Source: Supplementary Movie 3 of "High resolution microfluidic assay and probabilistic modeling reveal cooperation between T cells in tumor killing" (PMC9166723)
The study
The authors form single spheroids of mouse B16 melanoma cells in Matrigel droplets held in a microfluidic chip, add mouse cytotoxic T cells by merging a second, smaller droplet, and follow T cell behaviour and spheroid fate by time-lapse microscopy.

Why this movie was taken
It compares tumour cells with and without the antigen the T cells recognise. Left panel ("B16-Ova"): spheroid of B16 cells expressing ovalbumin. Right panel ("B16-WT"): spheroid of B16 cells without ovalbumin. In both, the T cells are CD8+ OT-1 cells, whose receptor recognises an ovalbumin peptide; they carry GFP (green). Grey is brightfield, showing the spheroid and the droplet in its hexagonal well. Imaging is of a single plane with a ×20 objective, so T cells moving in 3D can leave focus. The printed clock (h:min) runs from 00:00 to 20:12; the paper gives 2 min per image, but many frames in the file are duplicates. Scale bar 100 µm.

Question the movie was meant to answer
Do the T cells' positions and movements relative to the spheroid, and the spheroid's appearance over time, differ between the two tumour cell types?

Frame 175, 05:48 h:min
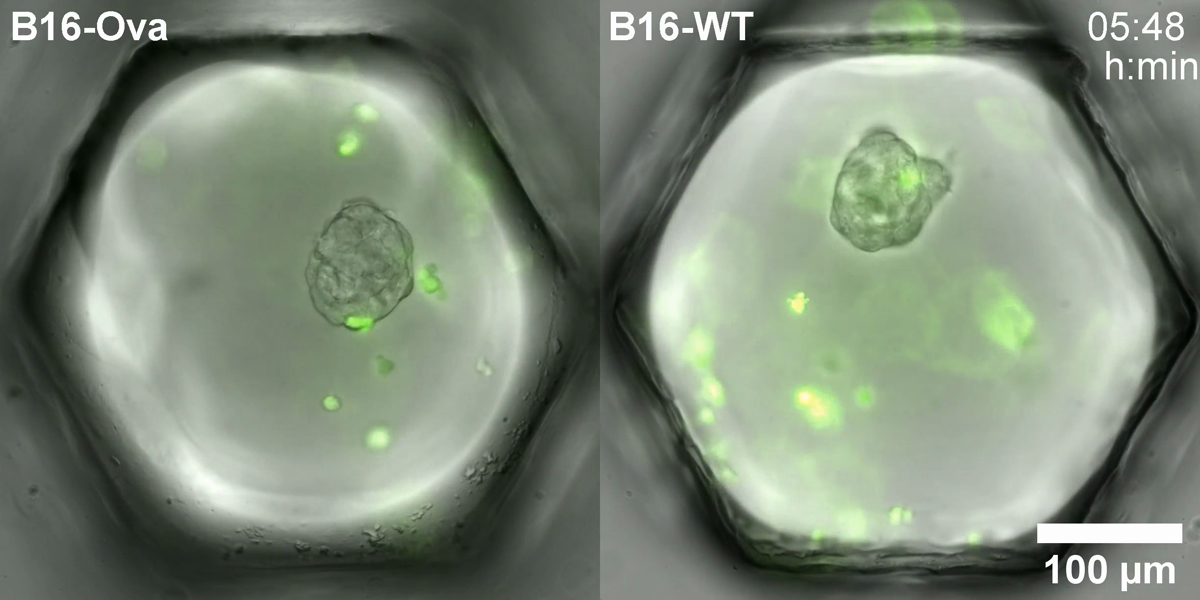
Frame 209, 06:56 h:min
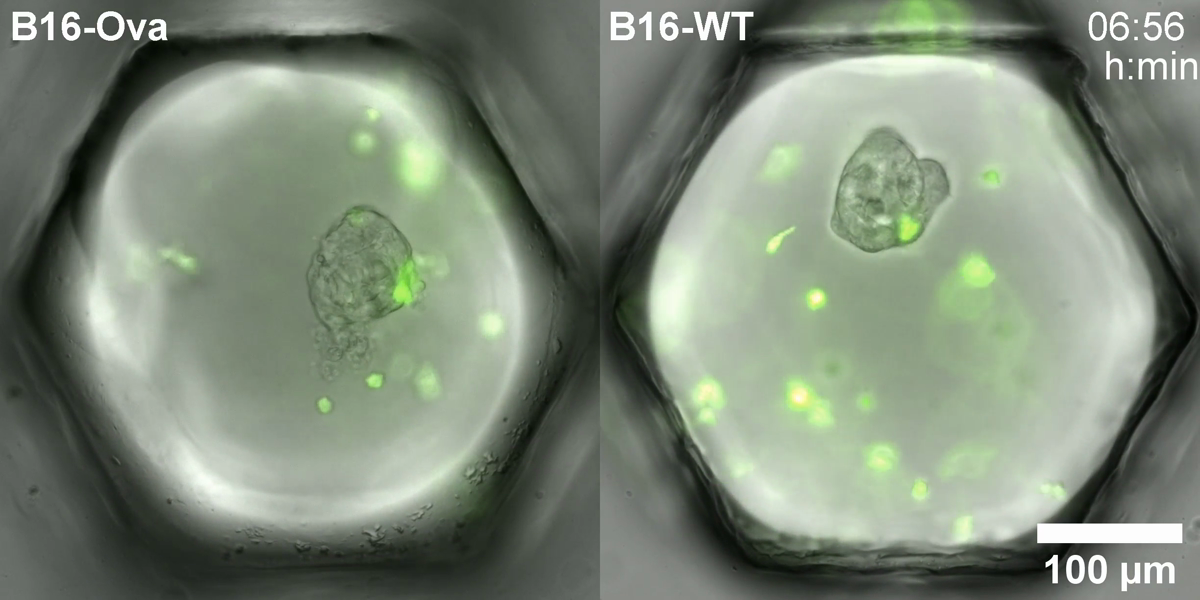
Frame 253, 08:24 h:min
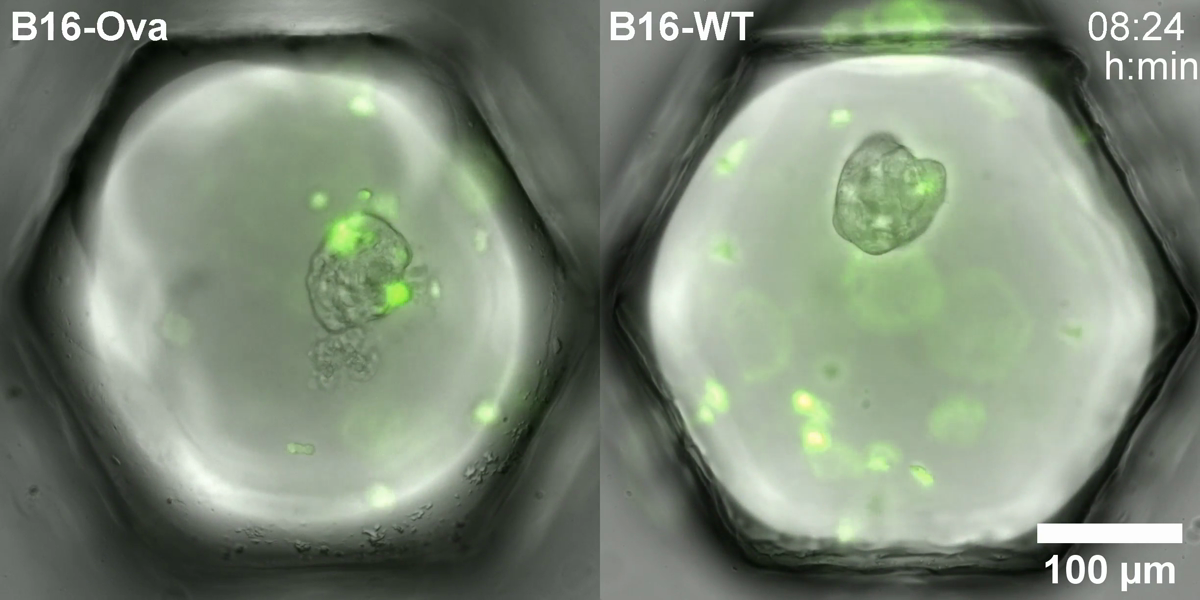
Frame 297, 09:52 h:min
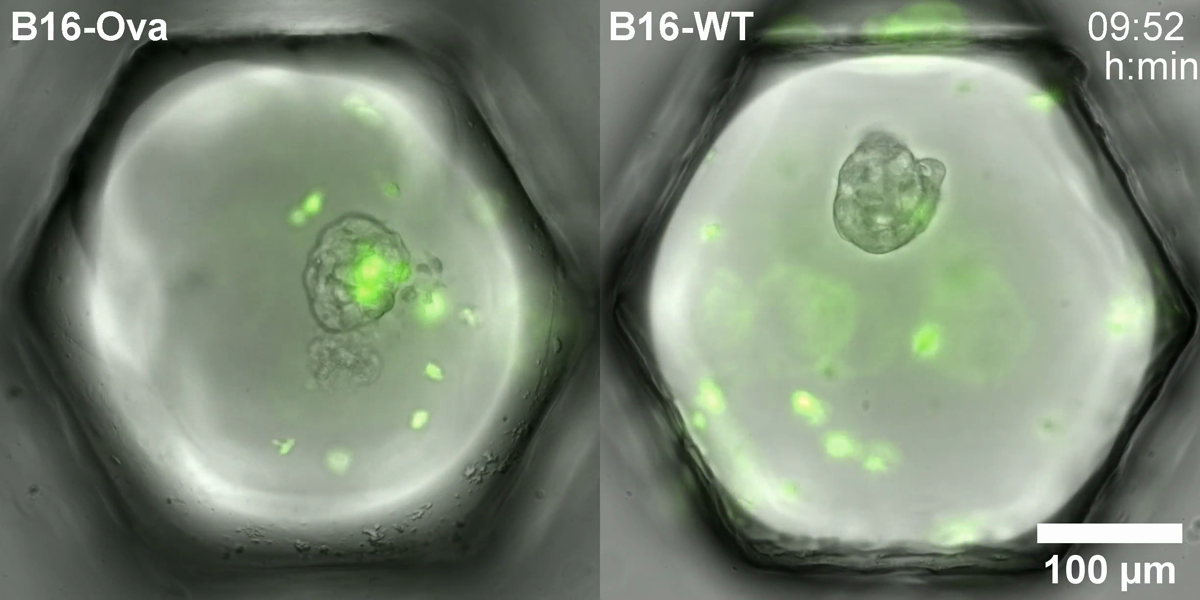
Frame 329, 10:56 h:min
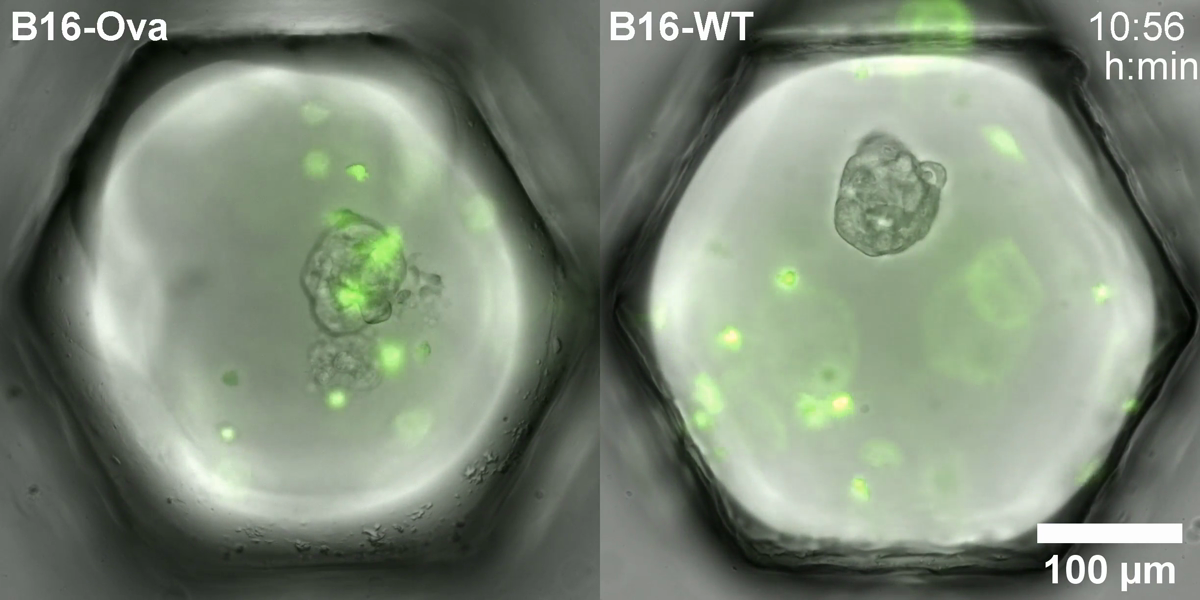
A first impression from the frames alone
One T cell apparently patrols an antigen-free tumour for about four and a half hours. Seen: from 05:40 to 10:16 a single GFP signal keeps moving within the B16-WT outline (projecting cell, centre, both flanks, upper pole) at about 3-4 µm/min, without stopping, causing fragments or being joined by a cluster. Other T cells approach, touch or cross and leave. A random walker in the gel would be expected to leave sooner. Inference: the tumour-gel boundary or integrin adhesion may trap a scanning T cell, giving a long-lived surveillance state without a stop signal. Identity is not certain because GFP fades at times.

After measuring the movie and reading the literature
T cell roams an antigen-free tumour for hours
In one movie of one melanoma ball lacking the antigen it recognises, a killer T cell was seen moving within the tumour outline for about two hours, perhaps three, without stopping or visible damage, but the claimed four and a half hours by one cell, and whether this exceeds chance, are not shown.

The tests that would decide this claim, 3D tracking, adhesion blockade and more WT spheroids, cannot be run on a single-plane movie of one WT spheroid, and the control that could be run is not clear-cut. What remains is one episode.

A killer T cell that meets its antigen is expected to stop; one that does not should move on. The first reader saw a cell that stayed within an antigen-free melanoma spheroid for four and a half hours and kept moving.

The movement is real. From frame 169 a sharp GFP cell travels over the projecting cell, the centre, both flanks and the lower pole of the B16-WT spheroid, at about 3.6 µm/min. The outline is dark at 329-333, so it is not autofluorescence. No fragments or cluster follow, which fits the paper's Fig. 4d.

The duration is overstated. By eye one cell can be followed for about two hours, frames 203-263. Extending back to 169 means crossing frames 199-201, where only a glow is left and a gel cell touches the left flank. The automatic track gives 180 min only by bridging three gaps, and 76-136 min with none. After about 253 a second, defocused cell shares the outline, and at 265-275 no sharp cell is visible. Four and a half hours is occupancy, not a proven single stay.

Nor is the stay clearly unusual. Compared with 60 same-size gel discs, the spheroid track is longest with two-frame gaps and a 3 µm/min cut-off (180 against 148 min). With a 2.5 µm/min cut-off a gel track lasts 208 min, and under the strict gapless rule gel tracks are longer. The episode was also picked after viewing.

The simplest explanation is surface crawling, since the cell appears to turn at the outline, but contact is inferred. The source paper already says contact generally makes T cells explore the spheroid for a few hours, at lower speed. It does not say so for WT spheroids: its caption says T cells do not attach, and its WT leaving rate implies about ten minutes. Because only focal-plane cells are counted, fading may be scored as leaving; that is inference.

Movie 2 shows a contrasting, almost motionless cell, antigen unstated. In the nearest other study opened, CTLs beside non-cognate tumouroids do not accumulate, which agrees with this movie. Integrin or boundary trapping is untested. This is at most a modest new case of known surface exploration.

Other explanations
1. One cell for all 4.6 h: about 15%. For: sharp cell reappears at the margin. Against: 265-275 without a sharp cell, two light sources.
2. Relay or mixture of cells over the whole episode: about 80%; within 203-263 alone about 15%.
3. Ordinary gel motion, the cell passing above or below without contact: about 25%. For: gel discs give comparable durations under several rules. Against: it turns at the margins by eye.
4. Autofluorescence, dead cell or drift: excluded; the signal crosses the spheroid and changes shape, and the outline is dark at 329-333.
5. Selection: the best episode of 20 h, chosen after viewing, with about 20 in-focus cells detected per frame in the droplet; next longest track in the outline 72 min.

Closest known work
PMC9166723 (source, opened): the nearest. T cells explore spheroid surfaces for hours at about 3 µm/min. What is left as new: one such episode of about 2-3 h on a WT spheroid.
PMC7669268 (opened, selected passages): OT-1 CTLs beside non-cognate EL4 tumouroids do not accumulate; no hours-long single-cell stay in the passages read.
PMC8880789 (not opened, abstract): T cells scan target surfaces, with LFA-1/ICAM-1 junctions; general support only.
PMC11718817, PMC9913970 (not opened, abstracts): T cell motility in tumour models; no antigen-free surface crawler in the parts seen.

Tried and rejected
Green threshold with median background: nearly every early frame positive because of a static ghost. Bright overlay: saturated. Sharpness against radius (rho -0.49) and arrest count (31 of 94 steps <1 µm/min; longest run of slow steps 28): computed on a track merged with the ghost (105-309); they do not support the reading and were discarded as contaminated. With gap 1 and the low threshold the longest track was 105-197 at 1.5 µm/min, the same ghost merge. Stay regardless of speed: gel cells reach 892 min because many are parked. Movie 2 speed only in px, scale bar read failed. Not run or not possible: 3D tracking, adhesion blockade, inert-bead control, other WT spheroids.

